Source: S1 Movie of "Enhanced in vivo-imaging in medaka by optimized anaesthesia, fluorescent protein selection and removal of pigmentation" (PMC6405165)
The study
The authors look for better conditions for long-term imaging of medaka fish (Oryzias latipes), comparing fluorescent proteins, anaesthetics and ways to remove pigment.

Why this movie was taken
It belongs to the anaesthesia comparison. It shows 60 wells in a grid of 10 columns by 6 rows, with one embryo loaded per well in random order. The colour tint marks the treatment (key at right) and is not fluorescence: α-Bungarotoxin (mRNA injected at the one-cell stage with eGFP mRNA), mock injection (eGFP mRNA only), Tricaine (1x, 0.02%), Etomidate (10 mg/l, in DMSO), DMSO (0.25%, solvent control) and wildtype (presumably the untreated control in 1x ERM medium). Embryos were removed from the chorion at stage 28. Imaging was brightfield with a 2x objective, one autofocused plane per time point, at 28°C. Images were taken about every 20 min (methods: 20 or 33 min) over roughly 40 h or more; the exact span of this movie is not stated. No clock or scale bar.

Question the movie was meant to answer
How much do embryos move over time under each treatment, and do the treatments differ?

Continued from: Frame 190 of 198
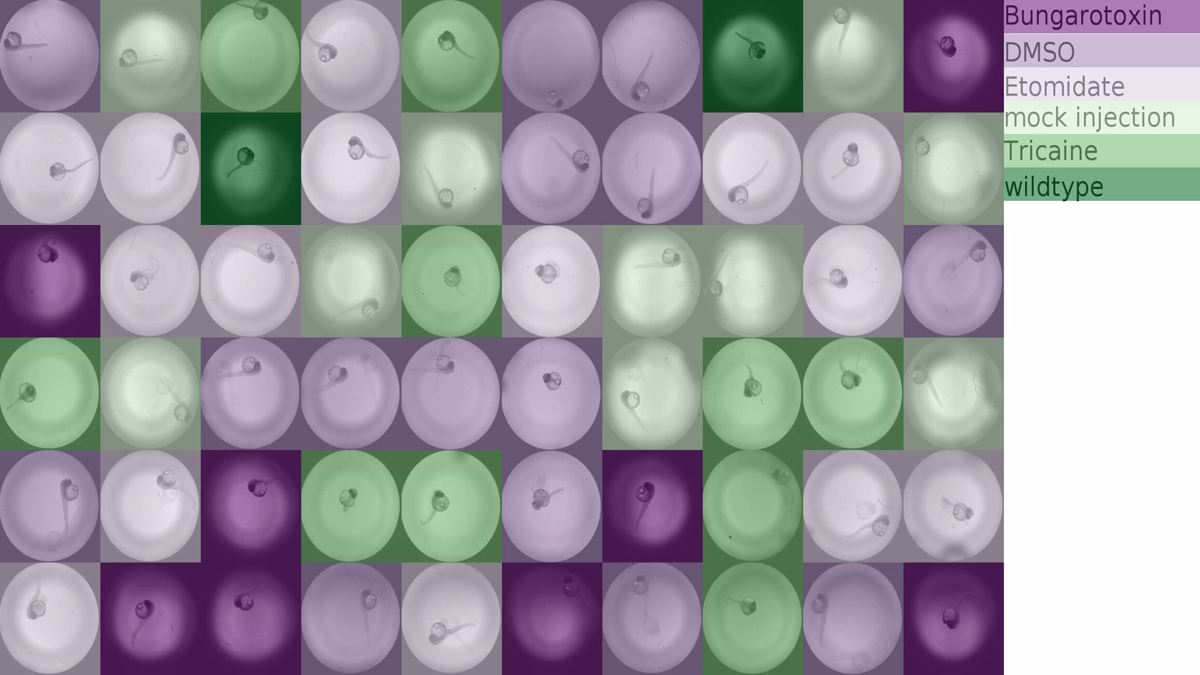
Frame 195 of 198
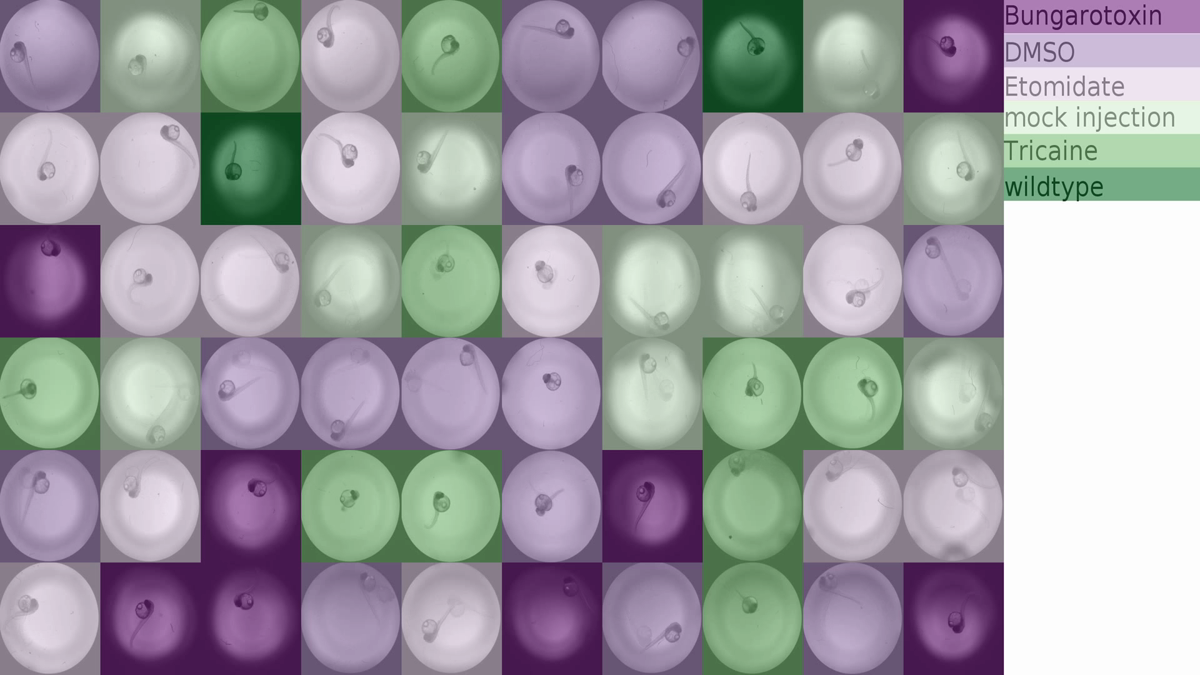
Sodium-channel block does not fully silence muscle in at least one tricaine embryo, probably because occasional impulses still get through. Its tail first turns slowly from up to left. Between two consecutive images the yolk then shifts toward the side and the tail swings round to point down. A jump that follows slow turning looks more like a muscle bend than smooth yolk-sac rolling, although a sudden slip is possible. Another tricaine tail keeps turning gradually clockwise from lower right to lower left, and the wall-circling embryo moves counterclockwise across the upper wall. One leaky muscle drive, at different strengths, could explain both the jump and the slow turning.

One DMSO embryo goes from the bottom to the upper part of its well, crosses it and drops again, while an etomidate embryo repeatedly reverses its tail near one spot. Mock-injected embryos cross their wells, and both wildtypes reorient.

Two bungarotoxin embryos shift, one up toward the wall and one downward, each by less than half a yolk's width and with the tail keeping its curve; the others hold position. Passive slip is likely: paralysed zebrafish embryos also slip during tail extension. Waning block is possible too, since those fish begin to recover on about the third day [PMC4526548]. The quiet DMSO embryo also stays put.

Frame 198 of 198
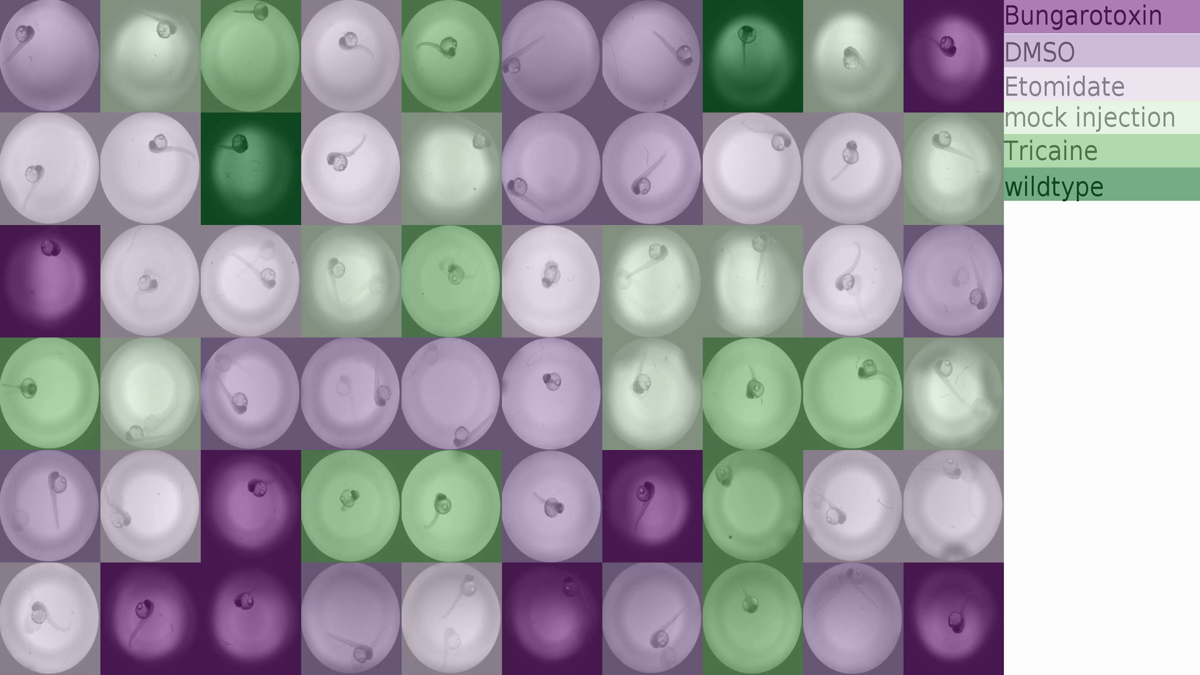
Interrupted neuromuscular transmission remains the most complete brake on movement: all eight bungarotoxin embryos stay in place and posture to the end, so the small shifts just seen do not grow into swimming. Sodium-channel block is leakier. The tricaine embryo that had just jumped shifts again, upward by about a yolk's width between consecutive images, its tail going from down to the lower right, and then stays there. A second abrupt shift in the same embryo makes a chance slip less likely and strengthens the case for escaping muscle bends. Slow rolling continues too, as the wall-circling embryo moves counterclockwise and another tail turns clockwise.

Etomidate still does not stop the motor network. One embryo travels from the bottom of its well to the upper wall, and two others reverse their tails and then reverse back. Mock-injected and DMSO embryos cross their wells and both wildtypes reorient, so injection and solvent spare movement.

Overall, bungarotoxin immobilises best, tricaine partly and etomidate poorly, though etomidate embryos lately shift only about half as far per image as mock-injected or DMSO ones. The quiet DMSO embryo, still in place, warns against judging any drug from one animal.

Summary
Medaka embryos move when spinal neurons excite muscle through acetylcholine receptors; before that, the yolk surface and periderm contract rhythmically, in other work from gastrulation to mid-somitogenesis [PMC10336567]. There is no clock. Every sixth frame repeats the one before, leaving 165 distinct images: about 55 hours at 20 minutes per image, or 90 hours at 33.

Early (frames 1–56, roughly the first 15 hours at 20 minutes), compact embryos settled and rolled in all groups, including the bungarotoxin group. By frame 81 (about 22 hours), free tails projected and six of eight bungarotoxin embryos had come to rest. By frame 106 (about 29 hours) all eight kept their places, though the last one turned on the spot until about frame 130. Tricaine embryos were mixed, and etomidate embryos roamed as the controls did. Later the DMSO and mock-injected embryos moved farther and farther, while etomidate embryos increased less.

Bungarotoxin stillness was not absolute. Between frames 184 and 193 four embryos each shifted by less than half a yolk's width, their tails keeping their posture.

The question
The movie answers this largely. The treatments differ in visible displacement, most clearly after frame 106; frames 1–56 do not rank the groups. In frames 176–198 the typical shift between images was nearly zero under bungarotoxin, about a twentieth of a yolk's width under tricaine, 0.7 under etomidate, 1.3 after mock injection and 1.7 in DMSO. Bungarotoxin therefore immobilises best. Tricaine removes most travel but not turning: nine of ten embryos turned by at least about a quarter turn after frame 138, and two also jumped. Etomidate does not immobilise. Its embryos reorient about as often as the controls but cover about half the distance of the DMSO and mock-injected groups, a gap that is clear only after about frame 157. The two wildtypes reorient constantly yet shift only about as far as etomidate embryos, and two animals are few. Images 20 minutes or more apart miss twitches and returns to the same place, so these are displacements, not movement rates.

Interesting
1. Bungarotoxin embryos rolled early and stopped one by one between about frames 57 and 130. Yolk-surface contractions ending with age are the likeliest cause; accumulating toxin is less so, since in zebrafish the injected mRNA blocks even the first twitches [PMC4526548]. The quieting is clear; its cause is not. Fast imaging of the yolk surface, with touch tests, would decide.

2. Most tricaine embryos turned slowly, several in one sense across many images. Because bungarotoxin embryos of the same age did not, a nerve-independent drive is unlikely, and weak bends escaping the sodium-channel block are more probable; zebrafish also twitch in 200 μg/ml tricaine, the concentration used here [PMC4526548]. I am fairly sure of the turning and less sure of its source. Muscle calcium imaging, and tricaine added to bungarotoxin embryos, would test it.

3. The late shifts of bungarotoxin embryos could be passive slips as the tail grows and the yolk shrinks, or the first sign of waning toxin, since paralysed zebrafish recover from about the third day. Unchanged tail posture favours slips. Touch tests at the end would tell.

4. Tails lengthened in bungarotoxin embryos, so outgrowth probably needs little movement. One DMSO embryo turned until about frame 110 and was then nearly still, with no clear free tail; it may be delayed or abnormal. Tail measurements and muscle staining would test both.

